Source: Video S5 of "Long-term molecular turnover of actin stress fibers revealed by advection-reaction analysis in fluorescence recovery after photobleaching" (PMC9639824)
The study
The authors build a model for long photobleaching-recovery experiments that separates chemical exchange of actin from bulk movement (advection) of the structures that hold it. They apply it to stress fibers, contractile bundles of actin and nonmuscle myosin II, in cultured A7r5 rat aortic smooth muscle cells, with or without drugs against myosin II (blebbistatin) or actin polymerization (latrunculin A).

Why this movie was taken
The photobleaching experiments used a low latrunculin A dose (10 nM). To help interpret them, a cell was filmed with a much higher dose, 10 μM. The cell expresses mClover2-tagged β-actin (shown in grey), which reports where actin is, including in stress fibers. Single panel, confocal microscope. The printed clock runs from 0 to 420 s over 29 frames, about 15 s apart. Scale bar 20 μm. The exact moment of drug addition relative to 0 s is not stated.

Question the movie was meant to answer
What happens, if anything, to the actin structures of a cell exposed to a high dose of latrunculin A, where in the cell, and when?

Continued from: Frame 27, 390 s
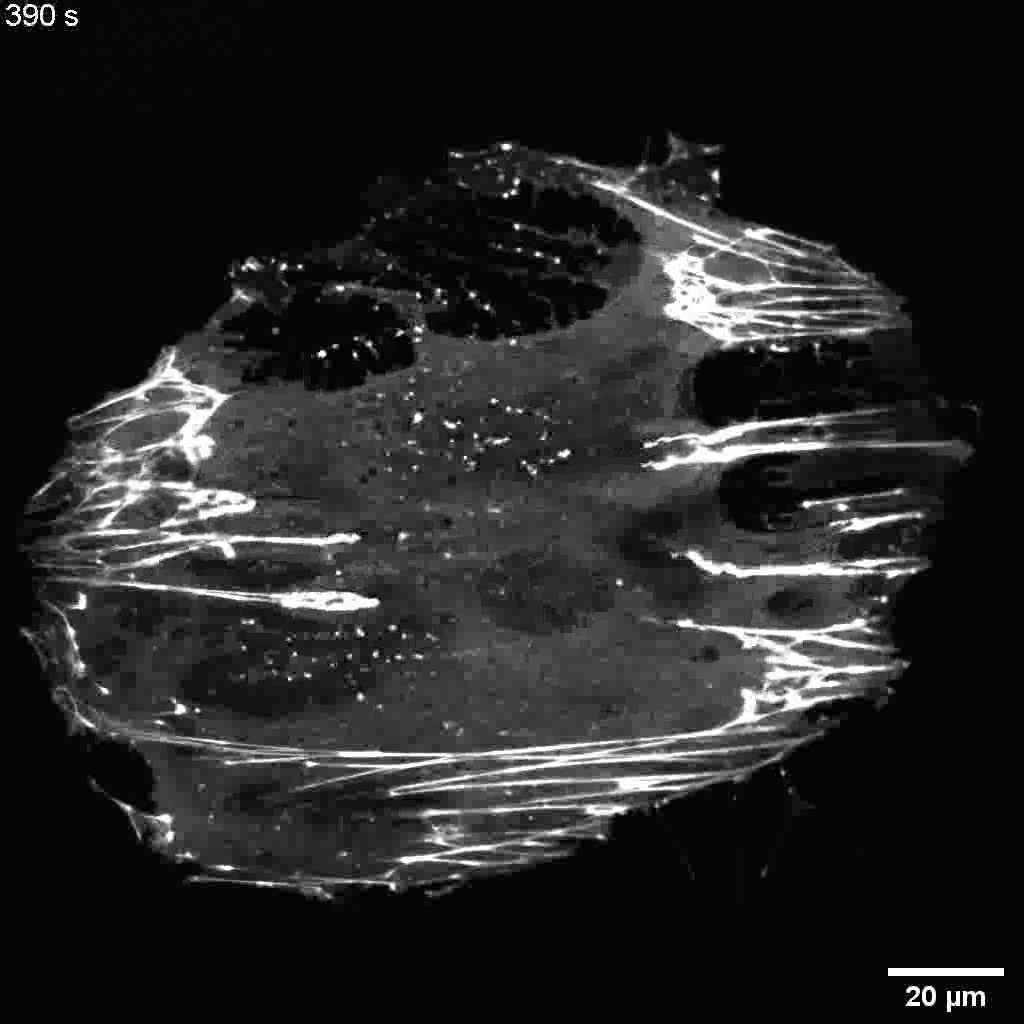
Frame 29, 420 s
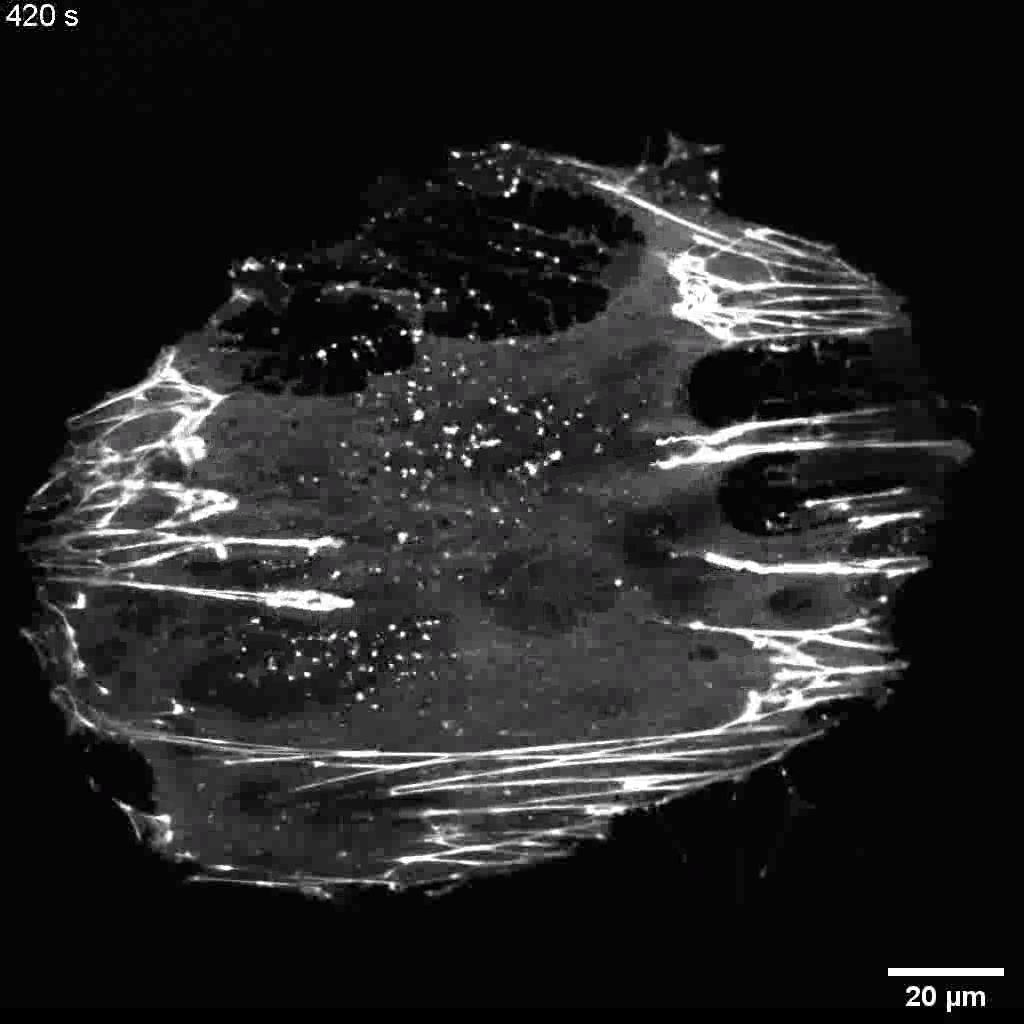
The cell's freed bundles are still contracting, slowly. The thick-tipped central bundle on the left withdraws a further 4 to 5 µm at a steady 2 µm or so per frame. Its dense tip and thinner shaft both shorten, which fits continued myosin II contraction. Facing right-hand ends retract about 2 to 4 µm, while the upper network barely moves.

Actin foci multiply and brighten above centre and at lower left, each region gaining more than half again in 30 s. Trackable foci stay in place as nearby bundles retreat, so they are probably held by the cortex or adhesions rather than dragged by bundles. The retraction fibers outside the cell do not change over the same frames, so the gain is probably real.

By the end, the cell has lost its continuous central bundles to local failure and contraction, leaving packed actin at both sides. Most of its lower-margin fibers remain straight, with their bleached marks still in place and only partly refilled, and most of the outline holds, so 10 μM latrunculin A acts unevenly over these seven minutes.

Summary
Stress fibers carry tension generated by myosin II along crosslinked actin and hold it through anchors and neighbouring bundles. At 0 s most of this cell's network is straight and continuous, but one group above centre is already wavy and broken. By 90 s bundles have let go near the right margin, at lower left and at upper left, and each freed end shortens while its neighbours stay straight. Between about 105 and 120 s the upper network separates from the left side, then compacts toward its right-hand anchors. Central bundles part one by one, at least one after a short segment of it had stretched from about 7 to 19 µm while the rest contracted, and essentially none spans the middle by 330 s. Freed bundles thicken as they shorten, mostly near their tips, often at an even pace, which fits myosin II contraction; elastic recoil may add to some fast starts. Retraction slows to about 2 µm per frame or less by 420 s, as stationary actin foci multiply. Most lower-margin fibers stay straight and most of the outline holds.

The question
The cell loses its stress fiber network bundle by bundle, through local failure and contraction rather than uniform dissolution. Loss is under way by 30 s, spreads through the upper region by 150 s (already clear at 90 s), and removes the continuous central bundles between about 150 and 330 s. The frame at 420 s shows packed actin at both sides, new foci and surviving lower-margin fibers. The movie answers what and where clearly for this cell, but when only partly, because the addition time is unknown and damage exists at 0 s. Stripes were bleached across the central and lower fibers within the first 30 s, and excited fluorophores can sever purified actin filaments (PMC11957145). The unbleached upper network fails too, so bleaching is not needed for failure, but without an untreated control the movie cannot exclude contributions from imaging or bleaching light, or show that the drug alone caused the failures.

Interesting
First, an unbroken bundle yields locally before it parts: one bleached mark lengthens nearly threefold by 210 s while another on the same bundle halves, and the break at 240 to 255 s falls in the stretched part. Such strain sites occur spontaneously in stress fibers and are normally stabilized by zyxin (PMC3749209). Lack of actin for repair is a plausible cause, but bleaching damage is another. I am confident of the stretching, less of the cause. Labelled zyxin with and without latrunculin or bleaching would test it.

Second, actin foci multiply from 345 s and stay put as bundles leave. They could be contracted cortex, aggregates or adhesion remnants. A compression refresh at 360 s sharpens faint detail, but their number keeps rising afterwards, so I am fairly sure most are new. Imaging in depth with paxillin and myosin II markers would distinguish these.

Third, rounded actin-poor openings form or widen where bundles withdraw, especially in the upper region between 90 and 330 s, although the outer edge mostly stays. They may be very thin cytoplasm or true transcellular holes, as described in endothelial cells with relaxed actomyosin (PMC5490010). I am sure they enlarge, unsure which they are. A membrane dye or electron microscopy would decide.

